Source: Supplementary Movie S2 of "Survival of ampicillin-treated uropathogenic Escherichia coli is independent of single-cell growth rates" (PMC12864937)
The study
The authors grow a clinical isolate of uropathogenic Escherichia coli (strain CFT073) in a microfluidic device, film single cells before, during and after exposure to the antibiotic ampicillin, and ask how a cell's growth before the drug relates to its fate.

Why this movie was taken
It is one of several example movies of cells followed in rich LB medium. The bacteria carry a plasmid for yellow fluorescent protein (YFP, shown green); loss of cellular fluorescence is used to score lysis. Phase contrast is shown in red, merged with the green. There is one panel. The large outer circle is the SU-8 microchamber patterned on the coverslip; the small inner circle is a pillar supporting the overlying membrane. The white arrow marks a cell being followed. Medium flows constantly; 50 µg/ml ampicillin is in it from 152 to 392 min (label "AMP"), then washed out. Images are 4 min apart for about 15.1 h; the clock, top right, is in minutes. Scale bar 10 µm.

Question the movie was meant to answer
What do individual cells, including the marked one, do before, during and after ampicillin exposure?

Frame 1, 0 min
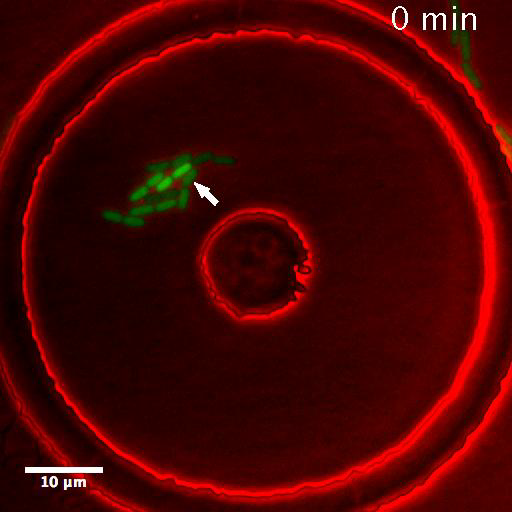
These uropathogenic *E. coli* are growing as a single-layer microcolony under a membrane, fed by flowing LB and still 152 min from ampicillin. Each rod holds its shape with a peptidoglycan wall that resists turgor. To elongate, it must cut that mesh and insert new strands, which penicillin-binding proteins crosslink; at division, related machinery builds the septum. Ampicillin acylates those enzymes, so in growing cells cutting outpaces repair until the wall fails and the cytoplasm escapes. Because YFP is a soluble cytoplasmic protein, its abrupt loss will report lysis. Killing by β-lactams usually scales with growth rate, so the experiment asks whether survivors were already slow or dormant, or were growing like their kin.

About a dozen or so cells now lie in the chamber, intact and YFP-positive. They are regular rods about 3 µm long, without filaments or bulges, and many sit end to end as probable recent sisters, consistent with active division, though one frame cannot give a rate. YFP varies severalfold between neighbours, probably through differences in plasmid copy number or expression; it need not track growth. The marked cell, at the colony's edge beside the brightest rod, is fairly dim but otherwise ordinary in shape, so nothing yet sets it apart.

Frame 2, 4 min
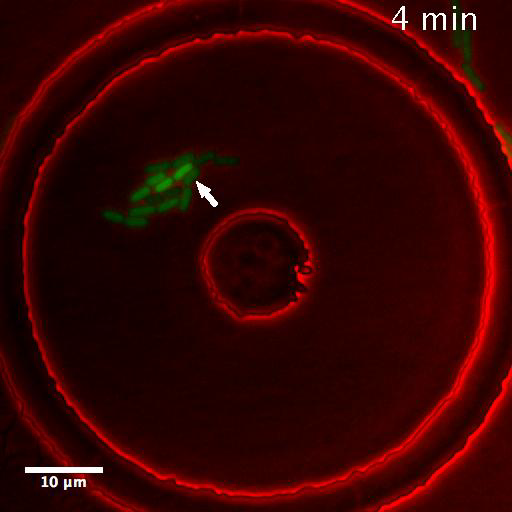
The colony has changed little in these 4 minutes, as expected: *E. coli* in rich LB typically doubles in about 20–30 minutes, so each rod should have lengthened by only around a tenth. The chain of rods at the colony's edge reaches perhaps a few tenths of a micrometre farther out. That fits neighbours elongating and pushing one another along, but it is too small to separate from drift or the slight focus change, so it gives no growth rate yet.

I see no clear new division and no lysis. YFP is a little lower in nearly all cells at once, including the brightest. Cells would not lose a stable protein together this fast, so this probably reflects focus or illumination. Lysis would instead empty single cells, and every rod still holds its YFP. The marked cell remains intact and dim against its brighter neighbour, with no sign yet that it grows differently.

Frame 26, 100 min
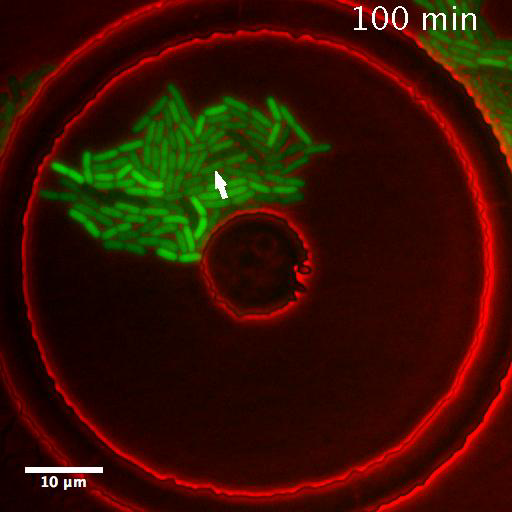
The colony is growing exponentially: from roughly 15 rods it has reached well over 100, about three doublings in 96 minutes, or one every half hour or so. Rod length stays near 3 µm, so septation is keeping pace with elongation. These cells are therefore building wall at a high rate, the state in which β-lactams usually kill best.

The marked lineage is growing like its kin. The marked cell lengthens from about 3 µm at 16 min to 4 µm at 24 min and divides by 32 min; the daughter then followed divides at about 60–64 min, and its daughter at about 92 min. Each newborn is about 2.3–2.7 µm long and reaches 4 µm or more before septation. One full cycle every half hour matches the colony as a whole, so this lineage is neither dormant nor slow. Relatives growing around it have moved it from the edge into the interior, where it is dimmer than many edge cells.

Because the rods elongate in a single layer, they push on one another. The loosely aligned group has broken into patches of differing orientation, and its edge met the pillar by about 84 minutes, where one bright rod is kinked, either by compression or at a forming division site. YFP rises as cells multiply, so synthesis at least offsets dilution, though focus may contribute. No cell shows the abrupt emptying of lysis.

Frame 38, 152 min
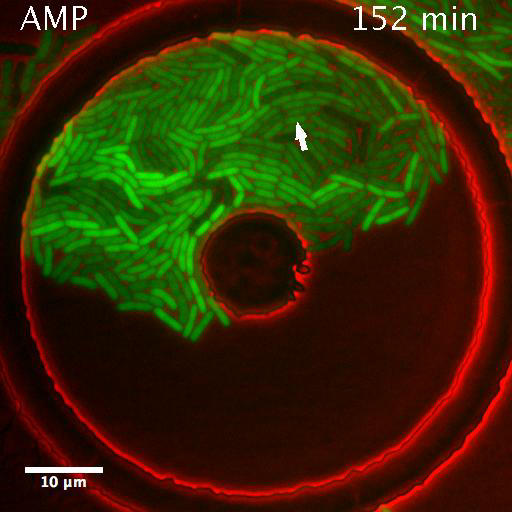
The colony keeps growing and dividing up to the moment ampicillin enters. The sheet has expanded about 2.4-fold in 52 minutes, somewhat more slowly in area than before, perhaps because rods pack more tightly once they meet the walls. Rods remain roughly 2–4 µm long, so division still matches elongation. The drug therefore meets mostly fast wall-builders. No rod yet bulges, filaments or empties, as expected: penicillin-binding proteins must first be acylated and wall damage accumulate.

The marked lineage keeps its half-hour cycle, dividing at about 116–120 min and again at about 148–152 min, the fourth and fifth divisions since the start. The cell now marked is thus a newborn of about 2.2 µm, displaced about 12 µm by its neighbours and lying among dim, densely packed rods. It meets ampicillin just after birth, as a cell from an actively dividing line.

Growth pressure pushed the first rods against the chamber wall by about 108 minutes. Rods now line much of that wall and curve around the pillar. The kinked bright rod there resolved into two rods end to end, so its kink was probably largely a division site. Bright and dim rods form clusters, suggesting descendants inherit YFP level, perhaps through plasmid copy number.

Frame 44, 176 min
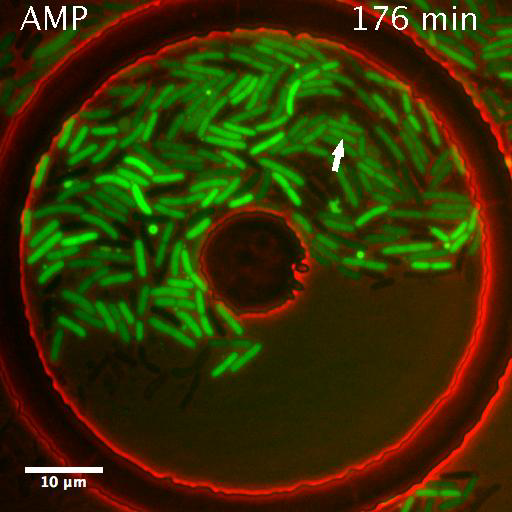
Ampicillin is now breaking the walls of growing cells, and the colony has switched from expansion to lysis. A round YFP-filled body near the pillar at 156 min is gone by 160, with dark rods at that site. This fits cytoplasm bulging through a failed wall, then bursting. Losses accelerate after 164 min. By 176, gaps riddle the sheet and YFP-negative, rod-shaped ghosts lie beyond its edge, so much of the envelope outlasts the lost cytoplasm.

Growth continues while this damage builds. The colony front still advances early on, and the marked cell lengthens from about 2.2 µm at 152 min to about 3.7 µm at 176, close to its pre-drug rate, without dividing. It was therefore building wall while exposed to the drug, yet it keeps its shape and YFP. Many neighbours also persist, so it is not yet exceptional. The sheet's rearrangement has carried it about 6 µm.

Lysis strikes interior and edge alike, implying the drug penetrates this thin layer, and removes bright and dim rods, so YFP level offers no obvious protection. Kin die at different times, perhaps reflecting cell-cycle stage or wall-repair capacity; the marked cell was newborn when the drug arrived.

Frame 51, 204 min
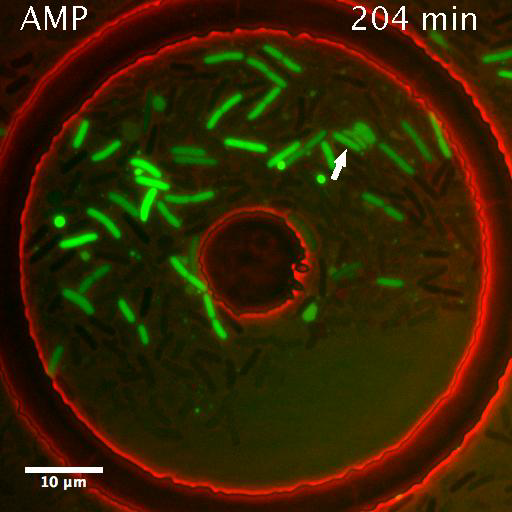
Ampicillin has killed most of the colony in these 28 minutes: from roughly 200 YFP-positive cells, only about 40 remain, among many rod-shaped ghosts. Losses are heaviest before about 196 min, but with fewer cells left it is unclear whether the risk per cell has fallen.

The wall fails in more than one way. Many rods simply lose YFP between frames, as expected if a local breach releases the cytoplasm. Others become rounded, probably because the weakened wall no longer constrains the membrane. One dim body swells over some 20 minutes and empties by 204, while a compact bright one persists for about as long. Bulging therefore need not cause immediate bursting, as my earlier example suggested.

The remaining rods, many 4–5 µm long, are somewhat longer than before treatment, suggesting some elongation without division. The marked cell fits this: it has almost stopped, gaining at most a few tenths of a micrometre since 176 min to reach about 4 µm, near the length at which its line used to divide, but no septum forms. It keeps its shape and YFP in a small cluster beside a swollen neighbour. It has outlasted most kin, but retained YFP alone does not show viability.

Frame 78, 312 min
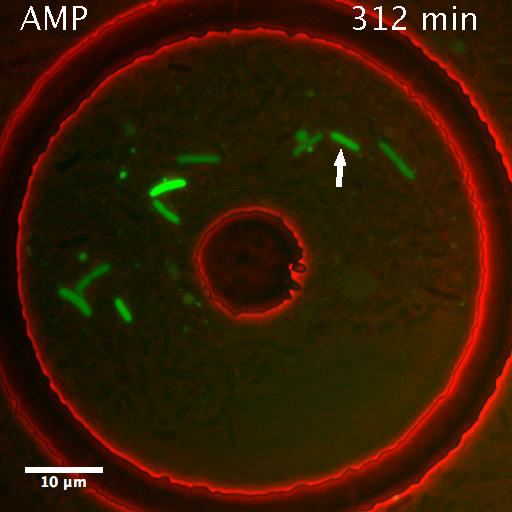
Ampicillin killing has slowed sharply, leaving a small tolerant remainder. YFP-positive rods fall from about 40 to 11 or 12 by 260 min, but only two or three more are lost by 312, suggesting biphasic killing, although counts are now small. That begins to answer my earlier doubt: risk per cell has probably dropped.

The survivors have essentially stopped growing. The marked rod stays about 4 µm long for 108 min, over three pre-drug doubling times, and several others change little and do not divide. With little wall remodelling, blocked crosslinking would do less damage. For the marked cell this arrest began under the drug, since its line was dividing every half hour before exposure. YFP retention still does not prove viability.

Failure continues in some holdouts. A rod with a bright side bleb from 260 to 284 min is lost by 288, and the marked cell's neighbour now carries rounded bodies, probably extruded cytoplasm. Older ghosts fade as their remaining envelopes degrade or wash away.

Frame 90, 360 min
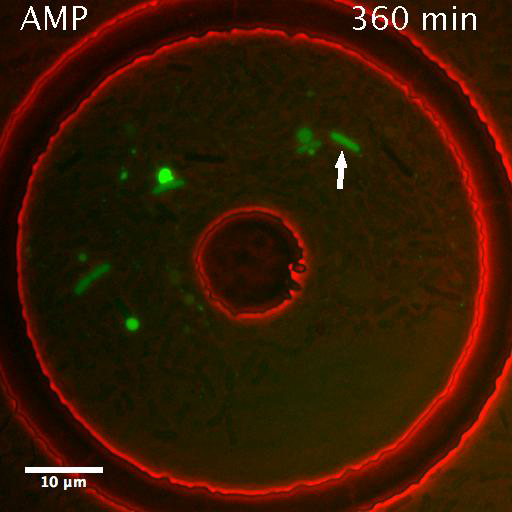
Ampicillin is still killing the tolerant remainder. Of nine YFP-positive rods, two already altered counting the marked cell's blebbing neighbour, only the marked cell and one curved rod, which has a faint waist near its middle, remain without bulges. My inference of biphasic killing with lower risk per cell was premature: arrested growth may have delayed failure, but wall damage evidently continued.

Most walls fail locally, letting turgor push membrane-bound cytoplasm through a breach. One rod bulges near mid-cell by 316 min and is lost by 336. The brightest rod's side bleb enlarges as the rod dims, so its cytoplasm moves into the bleb. A short rod blebs at one end by 328 and within 4–8 minutes has become a YFP-filled sphere beside an emptied wall. That sphere still holds YFP at 360 min, so its membrane is sealed, though viability is unknown. Two other rods each show a tiny bright side bleb only in the last frame before emptying, by 332 and 352 min, and one empties by 348 with no visible bulge. A breach can thus lead to lysis within minutes in one cell and to a lasting sealed body in another.

The marked cell remains about 4 µm long and undivided, with 32 minutes of drug left.

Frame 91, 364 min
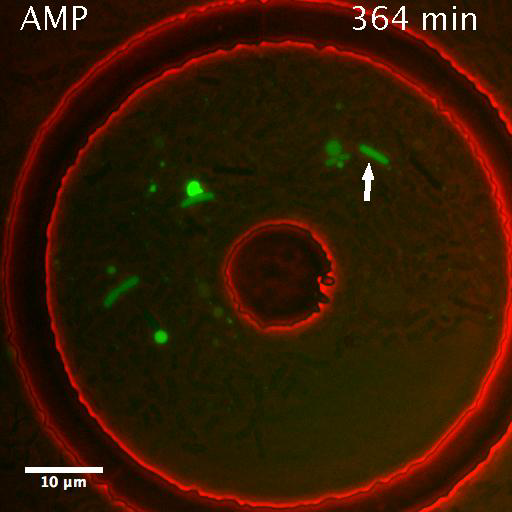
The ampicillin survivors are in a standstill over these 4 minutes: no cell visibly lyses, lengthens or divides. The marked cell and the curved rod keep their shape, length and YFP, so neither membrane has opened. The whole chamber, pillar and ghosts shift together with the cells, so this is stage movement, not motility or cells carried by flow.

The damaged cells are stable too. The large bleb and the dimmer rod beside it both keep their YFP, as do the sphere next to its emptied wall and the rounded bodies beside the marked cell. Their membranes therefore still hold protein where the wall has failed, probably because the pressure across them has fallen or balanced after extrusion. Slightly crisper outlines reflect focus, not recovery.

So short a pause does not mean killing has ended, and only growth after washout, 28 minutes away, can show whether the two undeformed rods are alive.

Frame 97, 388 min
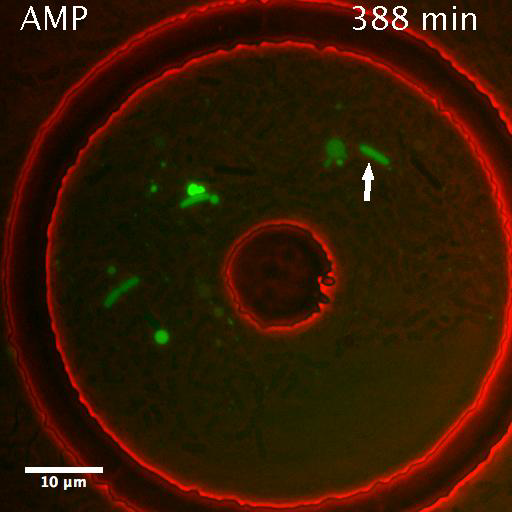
Ampicillin-damaged cells are still deforming, although none of the remaining YFP-positive bodies has emptied. The dim rod, whose large bleb arises near its middle, now pushes out a second, YFP-filled bulge at one pole, emerging from about 372 min and distinctly round by 380–388, while the large bleb becomes lobed. A new wall breach at that pole, with turgor forcing cytoplasm through, would explain this. I suggested pressure had probably fallen or balanced in these damaged cells; the new bulge argues against that for this rod.

Beside the marked cell, the neighbour's large rounded body expands as its smaller lobes shrink or become less distinct, probably because cytoplasm flows between connected compartments or they fuse. The sphere beside its emptied wall still holds YFP.

The marked cell, about 4 µm long, and the longer curved rod remain free of bulges, neither elongating nor dividing. With four minutes of drug left, both fit growth arrest with intact membranes; viability remains untested.

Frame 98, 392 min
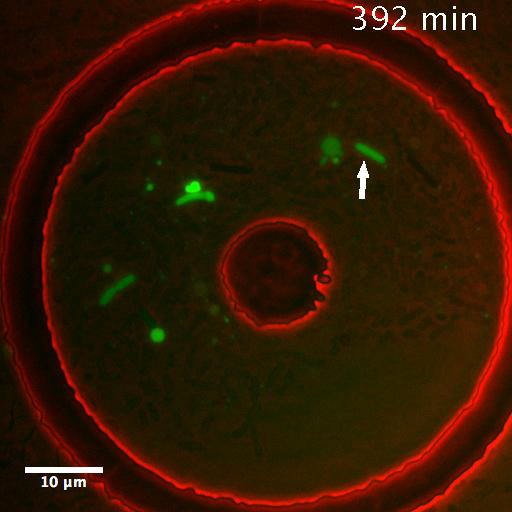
Ampicillin is now being washed out, but the marked cell and the curved rod do not respond within these 4 minutes, and no response would be expected. The drug must first clear the chamber, and ampicillin stays bound to penicillin-binding proteins for a long time, so a living cell would probably need newly made enzymes before it could resume wall growth. The marked cell, still about 4 µm long, and the curved rod keep their length and YFP without dividing. They enter recovery with sealed membranes, but are not yet shown to be alive.

The damaged rod is still redistributing its cytoplasm. Its large bleb loses some YFP as the rod and polar bulge brighten, which suggests the compartments remain connected and cytoplasm is flowing back into the rod. The rod looks more continuously curved and its polar bulge less sharply set off, so the neck between them may have widened as the damaged wall yielded. The total YFP of the pair does not fall, so nothing has leaked out. The sphere beside its emptied wall and the marked cell's rounded neighbour also hold YFP, so no further lysis accompanies the switch.

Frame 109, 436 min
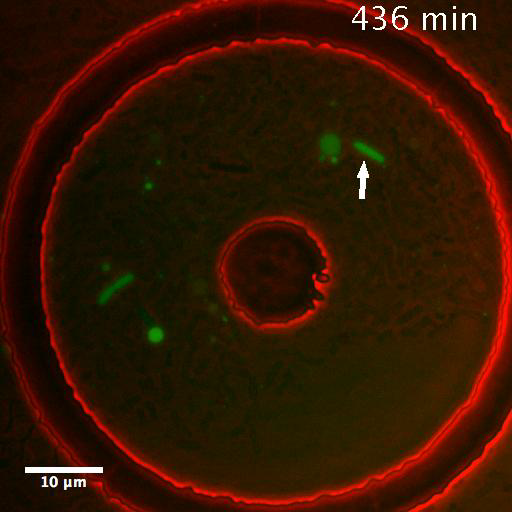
Ampicillin's damage outlasts the drug, and neither undeformed survivor has resumed growth 44 minutes after washout began. The bright rod and its large bleb vanish together by 400 min. If rod and bleb still shared cytoplasm, one membrane rupture would empty both, and the wall that seemed to yield at 392 min may have been close to failing. Because no clear ghost marks the site, detachment in the flow is also possible. The nearby small YFP-filled bodies stay in place.

The marked cell, still about 4 µm long, and the curved rod show no clear elongation or division over more than one pre-drug doubling time. A living cell could still be in lag, replacing acylated penicillin-binding proteins and repairing its wall before elongating; a dead cell with a sealed membrane would look the same. The sphere beside its emptied wall and the marked cell's rounded neighbour also keep their YFP, showing again that retention reports containment rather than recovery.

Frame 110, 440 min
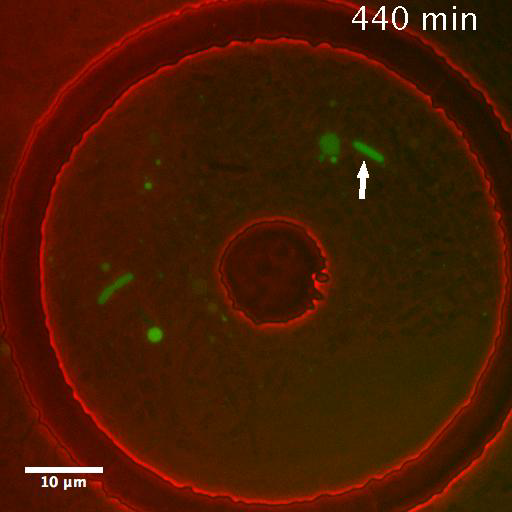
The two remaining rods stay arrested: 48 minutes after washout began, neither the marked cell nor the curved rod has measurably lengthened or divided. At the pre-drug rate, a cell would elongate by only about a tenth in 4 minutes, so this interval alone could not reveal the first slow growth. It adds little to the longer lag already seen, which still fits either wall repair before regrowth or a dead cell with a sealed membrane.

The curved rod, about 5.6 µm long, has a slight waist near its middle that was already there during treatment and has neither deepened nor relaxed. It is probably a division site stalled when ampicillin blocked the septum's penicillin-binding proteins, and it may be a weak point in the wall. The rod's YFP above background has not fallen. The fainter ghosts come with a brightening of the whole phase background and say nothing about the cells.

The marked cell's rounded neighbour and the sphere still hold YFP, so no further lysis is visible.

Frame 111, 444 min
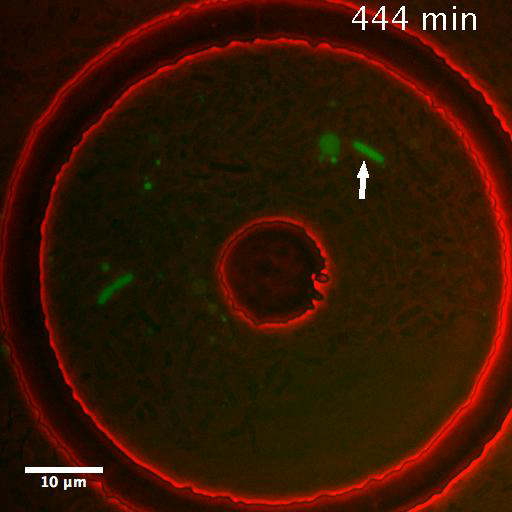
The sphere extruded beside its emptied wall has now been lost, 52 minutes after washout began. It had held YFP for about 108 minutes and was still round and bright at 440 min, then within one interval nearly all its signal disappeared, leaving at most a faint speck. Without an enclosing wall, only membrane contained that cytoplasm, so a single rupture would release the soluble YFP at once. The emptied wall stays put, with a dark remnant near where the sphere sat, which favours rupture in place over detachment into the flow. Either way, this extruded cytoplasm did not recover, and its long YFP retention was containment rather than survival.

The curved rod keeps its length, YFP and faint mid-cell waist, as expected for a stalled rather than an advancing constriction. Neither it nor the marked cell, a little over 4 µm long, has measurably elongated or divided. The marked cell's swollen neighbour keeps its YFP.

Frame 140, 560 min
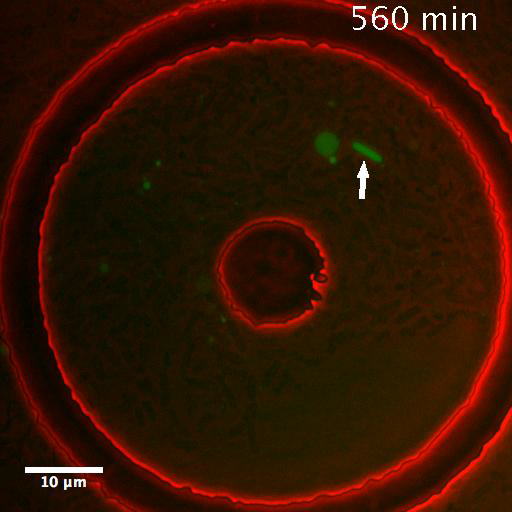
Delayed wall failure claims the curved rod, which loses its YFP by 460 min, at most 68 minutes after washout began. Its wall appears to fail at mid-cell: the rod keeps its length near 5.6 µm until 448 min, shortens to about 5.2 µm by 456 as a small bulge appears at the long-standing waist, and is empty 4 minutes later. A dark rod-shaped ghost remains, so this is lysis in place rather than detachment. The stalled division site was probably its weakest point. Lasting drug damage could explain the rupture; so could wall cutting that restarted there before enough functional penicillin-binding proteins were available. No elongation preceded the loss.

The marked cell is now the only YFP-positive rod. It stays a little over 4 µm long and undivided 168 minutes into washout, more than five pre-drug doubling times. That is a long lag if it is alive, but a dead, sealed cell would look the same. Its slow dimming is shared by other bodies, so bleaching or focus may contribute.

Its neighbour's main sphere becomes rounder and larger between 544 and 548 min just as one small lobe disappears, probably by membrane fusion. The sphere remains sealed but shows no return to rod shape.

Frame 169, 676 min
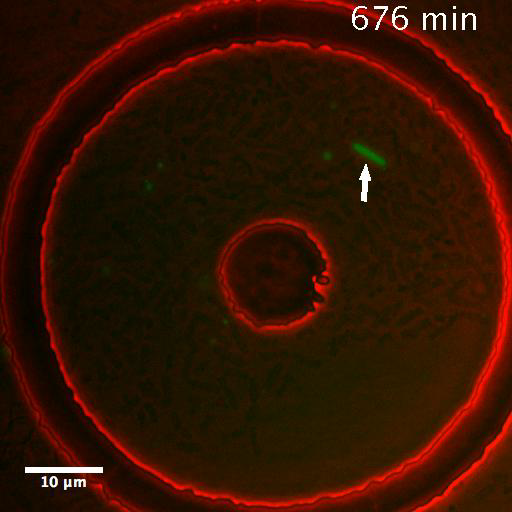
The marked cell has probably begun to grow again, the first evidence that it is alive rather than a dead, sealed cell. Through about 620 min it stays near 4.4 µm, then lengthens progressively to about 4.9 µm at 676, keeping a straight, even rod shape without visible division. Its total YFP, which had fallen by about a third since early treatment, turns upward at about the same time and gains roughly a quarter, while small inert YFP bodies elsewhere do not recover. Focus would not do that, so protein synthesis has probably resumed. Growth thus becomes visible nearly four hours after washout began, consistent with a long lag in which the cell replaces acylated penicillin-binding proteins and repairs its wall. It is still far slower than before the drug.

Its neighbour's large sphere, still sealed at 664 min though faint, empties by 668, probably by membrane rupture. The small YFP body left behind was already attached to it as a side lobe, so that compartment had its own sealed membrane. Two adjacent bodies thus diverge: the one that kept its rod shape, and presumably a working wall, grows, while the wall-less one fails.

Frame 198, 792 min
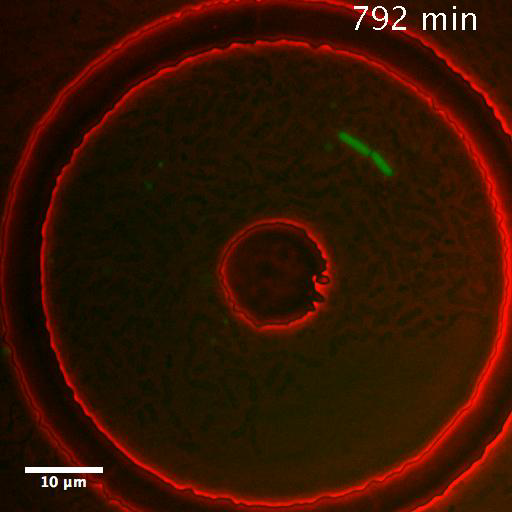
The marked cell is alive and reproducing, which confirms that it tolerated ampicillin and that its earlier arrest was a reversible lag. It lengthens slowly from about 5 to 5.6 µm by 716 min, then at a steadily rising rate, reaching a little over 7 µm by 772 min. A narrow YFP-poor gap near mid-cell at that point indicates a septum. By 792 min it has become two end-to-end rods, between 8.5 and 9 µm in total and somewhat unequal, with a sharper gap and a bend at the junction. Both signs suggest that the cytoplasm has partitioned and the rods are separating.

Working elongation and septation need functional penicillin-binding proteins, so the cell has probably replaced or freed enough of them and repaired its wall. It first divided at about 7 µm, well above the 4 µm or so at which its line divided before the drug, so septation lagged behind elongation. Growth over the last hour corresponds to a doubling time of about 100 minutes, some three times slower than before ampicillin, and is still speeding up. Total YFP nearly doubles, so protein synthesis is active.

The neighbour's leftover YFP body fades gradually without growing, and no other cell in the chamber recovers.

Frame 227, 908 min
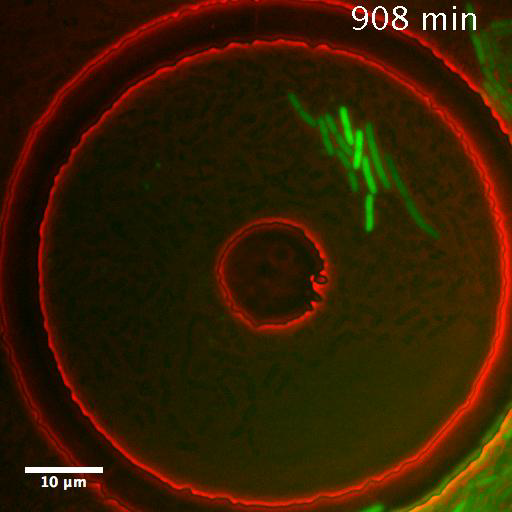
The marked cell has founded a new microcolony, so its tolerance was reversible and its descendants approach the growth rate the colony had before ampicillin. Its two daughters become four rods by 832 min and ten or more by 908. Combined rod length rises nearly sevenfold in 116 minutes, a doubling time of about 40–45 minutes, consistent with wall synthesis being largely restored.

Division has not normalised everywhere, and the defect runs in one branch. Descendants of the larger first daughter septate near 5 µm, still longer than before treatment. The smaller first daughter divided once, by 832 min, and neither of its daughters has divided since: one reaches about 8 µm and its outer sister lengthens from a little over 3 µm to roughly 12 µm, both without a clear septum. Elongation therefore works there while division lags, perhaps because that half inherited damaged septal machinery or a stress signal. In other work, damaged ampicillin survivors also divide into healthy and defective lines (PMC10090945). The filament dims as some relatives brighten, so YFP levels diverge within one clone, probably through plasmid copy number or expression.

No other cell inside the chamber recovers. YFP-positive bacteria crowding outside its wall probably descend from other survivors.

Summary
Uropathogenic *E. coli* growing in LB continually cut and rebuild their peptidoglycan wall. From 0 to 152 min the microcolony doubled about every 30–40 minutes, with rods staying near 2–4 µm. The marked lineage shared this growth, dividing five times at intervals of about 30 min, the last as ampicillin entered. Ampicillin is known to acylate the enzymes that crosslink new wall, so growing cells weaken themselves. Lysis began soon after the drug entered, was widespread by 176 min, and cut roughly 200 YFP-positive cells to about 40 by 204 min. Some rods emptied abruptly; others extruded membrane-bound cytoplasm first. Survivors stopped elongating, yet losses continued, leaving two rods without bulges at 392 min. The curved one lysed by 460 min, after washout. The marked cell grew from about 2.2 to 3.7 µm in the first 24 min of drug, stalled near 4 µm, elongated visibly again from about 620–640 min, divided at about 772–792 min, and had ten or more descendants by 908 min, doubling every 40–45 minutes. Its lag probably reflects replacement of acylated enzymes and wall repair. Regrowth without drug does not test inherited resistance; in a companion movie the progeny of another survivor lysed when ampicillin returned.

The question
The movie answers this well for one cell. Before the drug the marked cell was growing: its line elongated and divided every half hour (0–152 min), so pre-existing dormancy does not explain its survival. During the drug it grew at first (152–176 min), then arrested without dividing or lysing (about 180–392 min). Afterwards it stayed arrested for nearly four hours, then grew and divided. Most of its kin, growing alike, lysed (156–204 min), a few failed later, and it alone recovered inside this chamber. A companion movie shows a non-growing cell surviving too, so growth before the drug does not by itself decide fate. In other work, most *E. coli* surviving ampicillin from exponential cultures were also growing beforehand, and one arrested under drug and resumed division about six hours after removal (PMC12074638). What separated this cell from its kin is not shown. It was newborn when ampicillin arrived, which may or may not matter; comparing time since birth between survivors and lysed kin would test that.

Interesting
First, lysis continued after washout, and at a telling place. The curved rod kept a faint mid-cell waist from at least 336 to 448 min, bulged at that waist at 456 and was empty at 460. The event is clear. That the waist was a stalled division site, and the wall's weak point, is my inference; FtsZ and fluorescent D-amino acid labels could test it.

Second, extruded cytoplasm stayed sealed for long periods: one sphere kept YFP for about 108 minutes, and the marked cell's neighbour kept its rounded bodies for about six hours. I am confident of containment but not of viability. Membrane-potential and DNA dyes, or osmoprotective medium, could distinguish inert vesicles from living wall-deficient cells.

Third, the division defect after recovery ran in one branch: both daughters of the smaller first daughter kept elongating without septa, to about 8 and 12 µm, while cousins divided. In a companion movie a survivor's descendant also became a long filament, and it later divided. Inherited septal damage or SOS stress are possible, and the mechanism is a guess. FtsZ and SOS reporters, with a chromosomal YFP control, would separate these.

